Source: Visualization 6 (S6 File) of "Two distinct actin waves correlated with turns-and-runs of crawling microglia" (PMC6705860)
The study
The authors film primary microglia from the cerebral cortex of postnatal day 1-2 Sprague Dawley rats, crawling with no external stimulus, and use several kinds of microscopy to examine how actin-based activity at the cell edge and over the cell surface relates to the way the cells move.

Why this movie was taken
It belongs to the confinement experiment. Instead of using drugs, the authors put cells in straight grooves moulded in PDMS (20 µm wide, target ridge height 4 µm), intended to prevent turning. One cell in a groove is shown, with the track running vertically; in the matching figure the cells head up. The image is label-free phase contrast, so grey levels do not report any specific molecule. Single panel, 91 frames; the printed clock runs from 0.0 to 45.0 min, about 30 s per frame (the paper's acquisition interval was 15 s). The view may be cropped and re-centred on the cell, as in the paper's analysis; this is not stated for the movie. The scale bar is probably 10 µm, as in the matching figure.

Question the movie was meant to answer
What happens at the edge, over the surface and in the body of a microglial cell over time when it is confined to a track?

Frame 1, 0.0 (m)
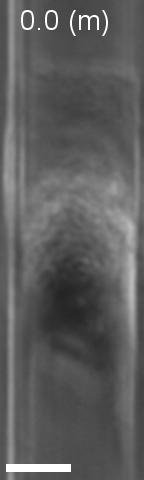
This microglial cell, a brain macrophage in culture, has polarised along a groove that lets it extend forward or back but hardly sideways. In crawling cells generally, actin polymerisation, largely Arp2/3-driven, pushes out a thin lamellipodium, adhesions grip the substrate, and myosin II helps draw the body and rear after it. The same actin machinery can raise ruffles or travelling waves on the upper surface. On open ground, microglia can change heading by shifting protrusion along their edge; here the walls remove most of that freedom without drugs, so the experiment asks how edge, surface and body behave when steering is restricted.

At the start the cell has a broad, thin lamella spanning almost the full track, with a nearly straight front edge running from wall to wall. Behind it, faint curved bands bow forward, and a rougher, arched zone separates the lamella from the body; these are probably surface folds or ruffles, though phase contrast cannot identify actin. The dark, optically thick body, probably holding the nucleus and most organelles, sits well back and ends in a short, slanted rear. This layout implies forward polarity, but one frame cannot show whether the edge is advancing or which way the bands travel.

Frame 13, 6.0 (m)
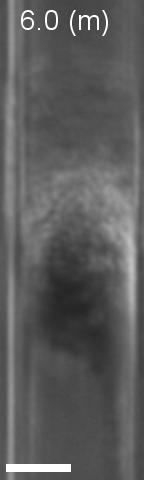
The microglial cell glides steadily along the groove while it holds its polarity and its surface keeps remodelling. Fine markings on the groove walls and floor behind the cell slide rearward past it at about 0.6–0.7 µm/min, so the view follows a cell that is moving toward its lamella. The lamella still fills the groove from wall to wall and cell length stays close to 44 µm, so protrusion at the front and retraction at the rear are balanced during travel.

The front bows slightly, tilts, then flattens again within the first three minutes, so small local advances even out instead of becoming a turn. At 2.0–2.5 min oblique folds also rise in the lamella, well ahead of the rough zone, and fade by about 3.5; they are probably actin-driven ruffles or waves on the upper surface. The fainter front at 6.0 min may be mostly softer focus.

The arched zone persists while its fine texture is largely replaced within a minute or two, with little net drift relative to the body. Actin probably assembles and disassembles repeatedly under the membrane in a zone the cell carries forward with it. Dark material at the front of the body also rearranges toward one wall, probably shifting organelles or changing thickness, while the rear keeps its slant.

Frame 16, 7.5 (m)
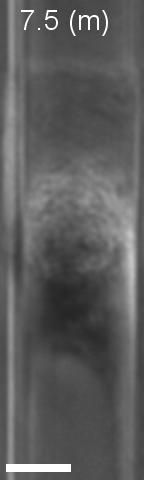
The cell appears to correct an uneven front by local protrusion instead of turning. At 6.5 min the edge lags along one wall; by 7.0 min it is domed, and by 7.5 min it again runs nearly straight from wall to wall. Probably actin assembly continues on the lagging side while the groove blocks sideways spread, though slowing of the leading side would give the same result. The edge's quick return at about the same distance from the body supports softer focus, not loss of the lamella, at 6.0 min.

At the rear, the slanted margin becomes a smoother, concave arch as the dark tip near one wall thins and fades. That fits release and retraction of a trailing attachment, probably helped by myosin II tension, but thinning alone could look similar.

Between them, the rough zone keeps exchanging its folds and now reaches farther back over the body, whose dark front has become more even across the track. No single fold can be followed.

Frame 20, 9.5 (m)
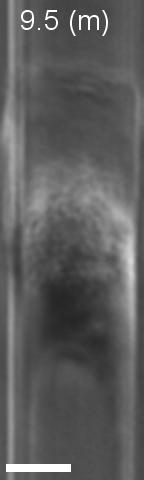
The lamella again makes its own folds well ahead of the rough zone, in short bouts like the one near 2.5 min. Several fine bands lie across its middle at 8.0 and 8.5 min, have mostly faded by 9.0, and by 9.5 a sharper curved pair sits just behind the leading edge. These are probably ruffles or actin-driven waves on the upper surface. Because the new pair appears near the edge after the earlier set has faded, it looks like a fresh bout, although 30 s sampling could miss a fast-moving band.

Meanwhile the front peaks toward one side at 8.0 min, levels by 8.5, and slopes back near the opposite wall at 9.5, without net extension from the body. Local protrusion thus keeps fluctuating without turning the cell.

The rough zone clears over its centre and becomes a more distinct arch along one flank, probably as surface folds or organelles redistribute. The rear still has its concave outline, with one side trailing along the wall.

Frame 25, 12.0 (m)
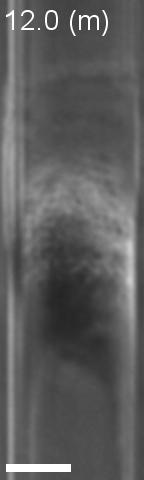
The lamella produces another bout of surface folding while the cell keeps its heading. The folds near the edge at 9.5 min are fainter at 10.0, and others lie farther back on the opposite side, so these may not be the same folds. By 11.0 min two stronger, oblique bands cross the lamella, one close behind the front. They largely clear by 11.5, leaving only faint bands at 12.0. Actin probably assembles under the membrane in pulses, lifting short-lived ruffles or waves. The front is uneven during this bout, then levels across the track, so edge and surface activity may be coupled.

The rough arch stays in place as its fine texture turns over, and the dark body reaches farther forward beneath its centre, probably through redistribution of organelles or thickness.

The rear loses its concave outline and slants again, trailing along one wall, so its reshaping is reversible. One side probably releases or contracts sooner than the other while the whole cell keeps moving forward.

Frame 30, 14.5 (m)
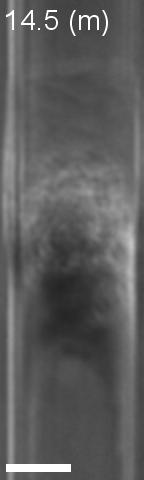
The lamella goes through a quiet spell, then starts folding again, while the cell keeps its heading. From 12.5 to 13.5 min its surface is nearly smooth behind a distinct front that domes, levels and domes again. The edge can therefore keep fluctuating with little visible folding, which weakens my suggestion that the two are tightly coupled. At 14.0 and 14.5 min fine oblique folds return just behind a fainter front, probably a new pulse of actin assembly under the membrane. The gap since the 11.0 min bout is longer than earlier gaps, so the pulses look irregular.

The rear swings back from a slant to a concave arch by about 13.5 min, again without breaking polarity, probably as attachment and contraction shift between its sides.

In the body, a mottled, lighter zone now separates a compact dark block from dark material ahead. Organelles or local thickness have probably redistributed; phase contrast cannot say which. The rough arch persists, its texture still turning over.

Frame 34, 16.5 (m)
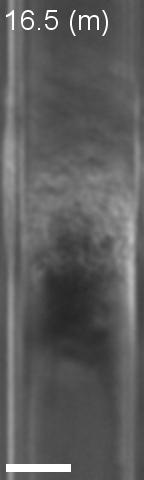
The lamella sustains its new folding bout while one side of its front becomes more active, yet the cell keeps its heading. At 15.0 min a dark band lies just behind a nearly level edge. By 15.5 min a short oblique streak appears at the front beside one wall, and at 16.0 the edge slopes forward toward that wall. Actin probably assembled faster there, driving a local protrusion or a lifted ruffle, while the wall limits sideways spread. By 16.5 min the edge is too faint to show whether the tilt corrected, and fine oblique folds cover more of the lamella.

The rough zone, an arch until now, broadens into a more even, wall-to-wall band by 16.0–16.5 min, probably as surface folds or organelles redistribute. Behind it, the dark block stays compact, with the mottled zone still ahead of it.

The rear arch flattens by 15.5 min, then slants, so its two sides continue to shift independently without breaking polarity.

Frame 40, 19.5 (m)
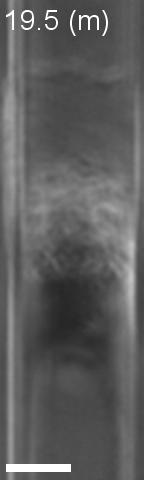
The lamella ends its folding bout and rebuilds a well-defined front without turning. Its oblique folds thin out by 18.0 min, and its middle is nearly smooth by 19.0. The edge, still faint at 17.0 min, slopes back toward one wall by 17.5 and again at 18.5–19.0, then runs nearly level but wavy at 19.5. The lagging side has probably caught up through local actin assembly. The crisp edge ahead of a smooth lamella again shows that edge activity does not need widespread folding, though sharper focus may add contrast.

The rough zone, broad and even at 16.5 min, regains nested, forward-bowed bands from 18.5 min, most clearly along one flank. These could be surface ruffles or organelles packed around the body. The dark material ahead of the compact block draws back slightly.

The rear changes from a slant to a shallower, more even margin, probably as its trailing side releases or contracts, so cell length stays about the same.

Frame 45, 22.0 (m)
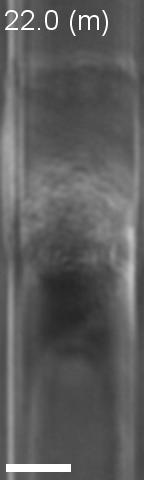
The lamella fires a short, lopsided folding bout, then restores a single clear front. Its middle is nearly smooth at 20.0 min. By 21.0 min short streaks appear behind the front near one wall, and by 21.5 near the other, where a dark line also lies just behind a blurred edge. By 22.0 min most have cleared, and a gently domed front stands slightly farther from the body. Actin probably assembled in local pulses, lifting ruffles on one side and then the other; whether one wave crossed between them cannot be told at 30 s spacing. The small forward gain is within earlier fluctuations, so it is not clear net growth.

Beside the body, oblique folds along one flank give way by 21.0 min to a curved ridge, which persists to 22.0. It is probably a membrane fold against the wall, though a large vesicle could look similar. The rough zone becomes a more rounded arch, while the compact block and rear change little, so polarity holds.

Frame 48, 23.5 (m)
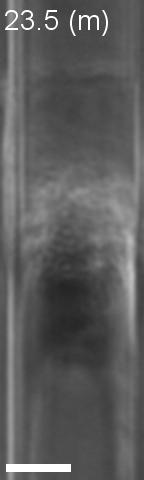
The microglial cell again evens out a lopsided front without lengthening or turning. Its domed edge slopes back toward one wall by 22.5 min, then runs nearly level by 23.0, where a short extra line lies behind it on the side that had lagged. Actin assembly probably resumed there, advancing the edge and lifting a small ruffle, though slowing of the leading side could also level it. Only faint bands cross the lamella at 23.0, and by 23.5 it is mostly smooth, so this is at most a weak folding bout.

The curved ridge beside the body breaks up by 22.5 min into smaller folds. This favours a membrane fold over a large, stable vesicle. By 23.0 oblique folds line both flanks beneath a clearer nested arch, then partly fade, so the surface around the body turns over even when the lamella is quiet.

The compact block persists. Front and rear shift back together in the view by a small amount, which may be re-centring, not retraction.

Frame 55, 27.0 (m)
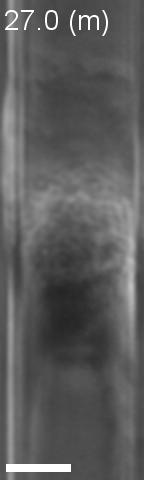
The lamella corrects another lopsided front, this time with folds that travel rearward behind the recovering side. Its nearly level edge at 24.0 min domes on one side by 24.5 and slopes well back toward the opposite wall. By 25.0 a new margin lies ahead on that lagging side, with a second oblique band behind it. Renewed actin assembly probably pushed out a fresh protrusion while the earlier margin lifted into a ruffle. One bright fold on this side can be followed from 25.0 to 26.0 min: it slides back about 2 µm, faster than the groove passes beneath the cell, so it moves rearward over the ground too. In other migrating cells, the actin network flows rearward fast in the lamellipodium and more slowly in the lamella behind it [PMC2535565]; such flow or a travelling wave could carry this fold. The bout has mostly faded by 27.0, leaving a wavy, blurred front.

From 26.5 min the rough zone gains a clearer rounded rim that curves down one flank, while the darker mottled material beneath it spreads toward both walls. Organelles or local thickness probably redistributed ahead of the compact block.

The rear is becoming straighter across, as its shorter side comes into line with the rest. Mottled material also lies along one wall behind the body and drifts back, either membrane left by the cell or an irregular stretch of wall it has uncovered.

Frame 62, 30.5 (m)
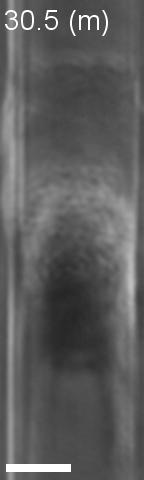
The microglial cell redistributes material in its body while its front settles slightly farther ahead. The dark mottled material that had spread toward both walls draws in from the flanks and, from about 29.5 min, merges with the compact block into one forward-tapering mass. Organelles or cell thickness have probably gathered along the midline, though phase contrast cannot tell these apart. Over the same minutes the rough zone's sharp rim softens into a broader, rounded arch down both flanks, its fine texture still turning over.

At the front, an oblique dark line lies just behind a sloping edge at 27.5 min, probably a ruffle lifted by local actin assembly. A strong folding bout follows at 28.5, then the edge tilts again and is nearly level by 30.5, with only a few faint folds in the lamella. Its usual position is now roughly 1 µm farther from the body than in the first 25 min, so the cell has lengthened by a few percent, probably because protrusion briefly outpaced the advance of the rear.

The rear margin, slanted or arched until about 20 min, is now nearly straight across, so its two sides advance together while the cell keeps gliding forward without loss of polarity.

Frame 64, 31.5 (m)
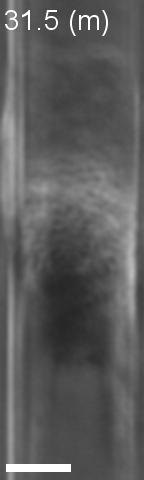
The microglial cell mainly remodels the surface over its body, while its front stays faint and uneven. At 31.0 min a compact bright patch appears in the rough zone near one wall, and oblique streaks line the opposite shoulder. By 31.5 the patch is still there and fine, stacked folds run across the zone, so the rounded arch has flattened toward a wall-to-wall band, as it did around 16 min. Probably actin turns over quickly beneath the membrane here, raising new small ruffles, though packed vesicles could look similar. The arch and band therefore look like alternating states of one zone.

The dark mass stays gathered along the midline. Its forward tip narrows at 31.0 and is blunter by 31.5, a small fluctuation in thickness or organelle packing.

At the front, the margin curves back toward one wall at 31.0, but by 31.5 it is too faint to say whether that side caught up. The lamella carries few distinct folds, and the rear hardly moves, so polarity holds.

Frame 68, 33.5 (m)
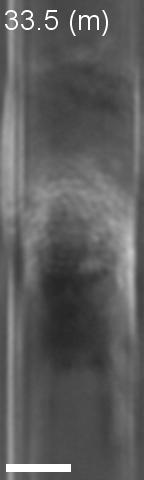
The lamella starts a new, one-sided folding bout while the body partly undoes its earlier gathering. Faint oblique streaks at 32.0 min largely clear by 32.5; by 33.0 two dark bands slope back toward one wall, one close behind the front and one deeper in the lamella. By 33.5 both are more diffuse and the deeper one has slid about 1 µm rearward, several times farther than the groove usually passes in 30 s. A local pulse of actin assembly probably lifted these ruffles, and rearward actin flow or a travelling wave carried them back, but the frames cannot show whether the deeper one came from the edge. The front stays blurred and no farther from the body.

The rough zone rounds from a band back into a nested arch, supporting alternating states. Its bright patch loses its distinct outline from 32.5 min, which favours a short-lived fold over a stable vesicle.

Beneath the arch, the tapering dark mass separates again: by 33.5 a blunt compact block lies behind a lighter, mottled zone. The merger near 29.5 was therefore reversible, probably reflecting shifting organelles or thickness. The rear margin stays straight, but from 32.5 min a small dark spot with a paler streak behind it sits against one wall beside the body, perhaps the start of a trailing attachment.

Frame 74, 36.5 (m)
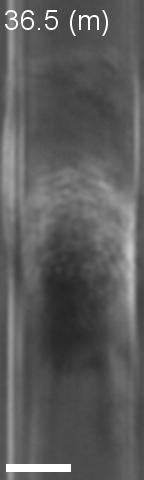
The microglial cell rebuilds a level front while folding stays mostly close to its edge. From 34.0 min a dark line lies just behind the margin. It is strongest toward one wall at 34.5 and toward the other at 35.5, then runs almost wall to wall at 36.0. Local actin assembly probably keeps lifting small ruffles along the edge, though 30 s spacing cannot separate successive folds from one sliding sideways. The middle of the lamella is mostly smooth by then, apart from short folds along one flank, so the 33.0 min bout has ended. At 36.5 the margin is fainter again, with weak oblique streaks on one side and no clear gain in length.

In the body, the compact block loses its blunt front from about 35.5 min, as mottled dark material fills in ahead and tapers forward, partly repeating the gathering near 29.5. Organelles or thickness probably shift back and forth along the midline. The rough zone stays a nested arch with its texture turning over.

The rear margin stays nearly straight across, but the dark spot against one wall persists and slips slowly back along the body. It moves more slowly than the groove does, so the cell is still drawing it forward, as expected for a stretched trailing attachment or retraction fibre.

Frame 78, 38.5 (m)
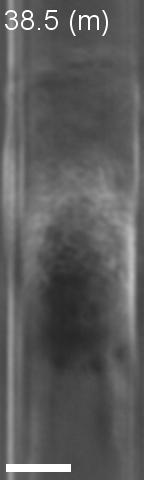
The lamella runs another brief folding bout close to its edge, again without turning or lengthening. At 37.0 min a dark, gently bowed band lies just behind the front, with a second short fold beneath it on one side. By 37.5 the margin is sharp and wavy, and reaches slightly farther forward on that side, where fine streaks trail behind it. Local actin assembly probably pushed this side out while lifting small ruffles. The front is blurred by 38.0, and at 38.5 only short, staggered lines remain near it, so any lead was brief.

On the same side, a steep fold rises along the shoulder of the rough zone at 37.5 and then softens, leaving the arch more diffuse. Whether it is linked to the edge activity is unclear.

The dark material beneath stays gathered into a rounded, forward-tapering mass, so the regathering from 35.5 min has lasted. At the rear, the dark spot and its pale trailing streak against one wall become more distinct, and by 38.5 the margin beside them is more ragged. The cell probably pulls against a lingering wall attachment there while it keeps its polarity.

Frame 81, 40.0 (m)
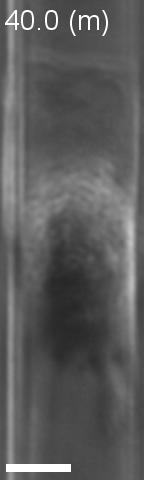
The microglial cell rebuilds a continuous front from the scattered activity near its edge, still without turning or clearly lengthening. By 39.0 min a gently bowed dark band lies behind the margin, strongest toward one wall. The edge is fainter again at 39.5, but by 40.0 a single margin runs from wall to wall, sloping back slightly toward the opposite wall, with only a faint curved fold behind that side. Local actin assembly has probably joined separate protrusions into one lamellipodial edge, although sharper focus could add to its clarity.

The diffuse rough zone regains a rounded rim by 39.0–39.5 min, then shows fine nested folds over its crown and one shoulder at 40.0. The steep fold seen there at 37.5 has therefore given way to new texture, which fits short-lived membrane ruffles, while the arch as a whole persists.

The dark mass beneath keeps its forward taper, with shifting mottling that probably reflects organelle or thickness changes. The rear outline becomes rounder on one side as its corner draws in, while the dark spot and pale streak still trail along the other wall, so the two sides of the rear appear to release unequally.

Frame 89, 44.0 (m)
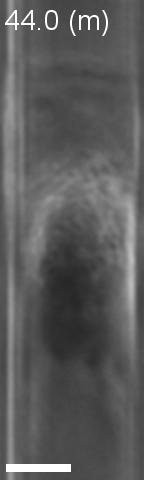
The lamella goes through another lopsided bout and levels its front again without turning or lengthening. The edge is faint at 40.5 min. By 41.5 short oblique folds lie in the lamella on one side, and at 42.0 the front reaches slightly ahead on that same side. A continuous, wavy margin spans the track by 42.5–43.0 and is nearly level at 43.5. Actin assembly probably strengthened on one side, then along the rest of the edge. At 44.0 several faint bands lie stacked behind a softer front, probably new ruffles.

Along the flank opposite the early protrusion, the rough zone's scattered texture consolidates from 42.5 min into a smooth, curved ridge that persists to 44.0. This is probably a membrane fold beside the thick body, like the ridge near 21 min, though a sharper drop in body thickness could look similar.

The dark mass briefly shows a blunt block behind a lighter mottled zone at 42.0–42.5, then tapers forward again, so its gathering still fluctuates. Its rear end draws forward by roughly 1 µm near 42 min and becomes rounded and oblique, while the dark spot still trails along one wall. The groove now passes at about 0.55 µm/min, slower than the average of about 0.75, so the cell has probably slowed; drag from this attachment is one possible cause, but the movie cannot test it.

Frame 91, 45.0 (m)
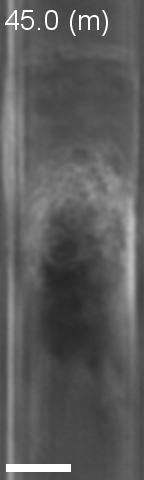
The microglial cell ends the movie by rebuilding a single front, still without turning. The stacked bands of 44.0 min largely clear by 44.5, leaving a smooth lamella behind a gently domed margin that lags along one wall, and at 45.0 it keeps that form. The dark line behind the margin lies slightly farther forward than at 44.0, probably through renewed actin assembly, but the gain is within earlier fluctuations.

The curved flank ridge thins at 44.5 and breaks into patchy texture by 45.0, favouring a transient membrane fold. Beneath the arch, a small dark patch and a lighter crescent now separate from the compact block, so organelles or thickness are redistributing again. The rear stays oblique, with its trailing feature still against one wall.

Over 45 min, then, this confined cell travels about 34 µm along the groove, roughly three quarters of its own length, without reversing or turning. It lengthens only slightly, while its edge, surface, body and rear keep fluctuating. Confinement limits turning without silencing this activity; whether surface folds drive travel cannot be judged here.

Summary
A crawling microglial cell extends a thin lamella, probably by actin assembly at its front, while adhesion and myosin II contraction bring the body and rear along. Here the lamella fills the groove, with a rough, folded zone behind it and a thick body at the back. The cell kept this layout from 0.0 to 45.0 min and glided forward throughout: groove markings slid rearward past it at about 0.75 µm/min on average, or about 34 µm in all, slowing to about 0.55 µm/min after 37.5 min. It did not reverse or turn, and its length rose only from about 44 to 46–47 µm, mostly when the front settled farther ahead near 28 min.

Its front repeatedly tilted, domed and levelled, often within a minute or two (6.5–7.5, 24.5–27.0, 41.5–43.5 min). Short folds, probably actin-driven ruffles or waves, appeared in irregular bouts (about 2.5, 8–11, 14–17, 21, 25–26, 28.5, 33 and 41–44 min), separated by quieter spells such as 12.5–13.5 and 18.5–20 min. Some folds could be followed for 30–60 s, and these slid rearward (25.0–26.0, 33.0–33.5 min). The rough zone replaced its texture within a minute or two while staying with the body, and shifted between arch and band. In the body, dark material gathered by 29.5 min, separated by 33.5, regathered from 35.5 and partly separated again by 45.0. The rear switched between slanted and concave until about 20 min, straightened by about 30, then gained a trailing feature along one wall from 32.5 and became rounded and oblique by 42.

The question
Largely answered for this one cell. It travels straight and persistently. The edge keeps fluctuating but levels (7.5, 19.5, 43.5, 45.0 min); folds come and go over the lamella (2.5, 11.0, 33.0 min), and traceable ones move back toward the body; the rough zone reshapes (16.5, 31.5, 36.5 min); body contents shift reversibly; and the rear changes shape without losing its place. Straight travel therefore continues alongside this activity, consistent with the groove limiting turning.

At 30 s spacing most folds cannot be followed, and no regular wave period emerged. With no matched unconfined cell or actin label here, neither confinement's effect nor a causal link between folds and movement can be tested.

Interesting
1. The front levels itself: lagging sides repeatedly catch up (6.5–7.5, 22.5–23.0 min). Membrane tension might balance the two sides; a keratocyte model treats it as equilibrating rapidly around the whole cell edge [PMC3086868]. The levelling is clear; the mechanism is a guess. Test: image labelled actin and a tension probe at 1–2 s intervals, in grooves of different widths.

2. The rear passes through distinct forms while the cell keeps moving: uneven until about 20 min, straight by 30, then trailing along one wall. The late trailing feature slips back at about half the groove's rate, as if stretched, and the cell is slower by the end. A lingering attachment might drag on it, but this is one cell and only a coincidence in time. Test: label paxillin and myosin II, cut the trailing strand with a laser and measure speed in many cells.

3. Dark body material gathers and separates over several minutes. Organelles could be shifting with contractile flow, or the cell could be changing thickness. The change is fairly clear, its identity uncertain. Test: label nucleus, lysosomes and membrane, measure height by quantitative phase or confocal imaging, then inhibit myosin II or microtubules.

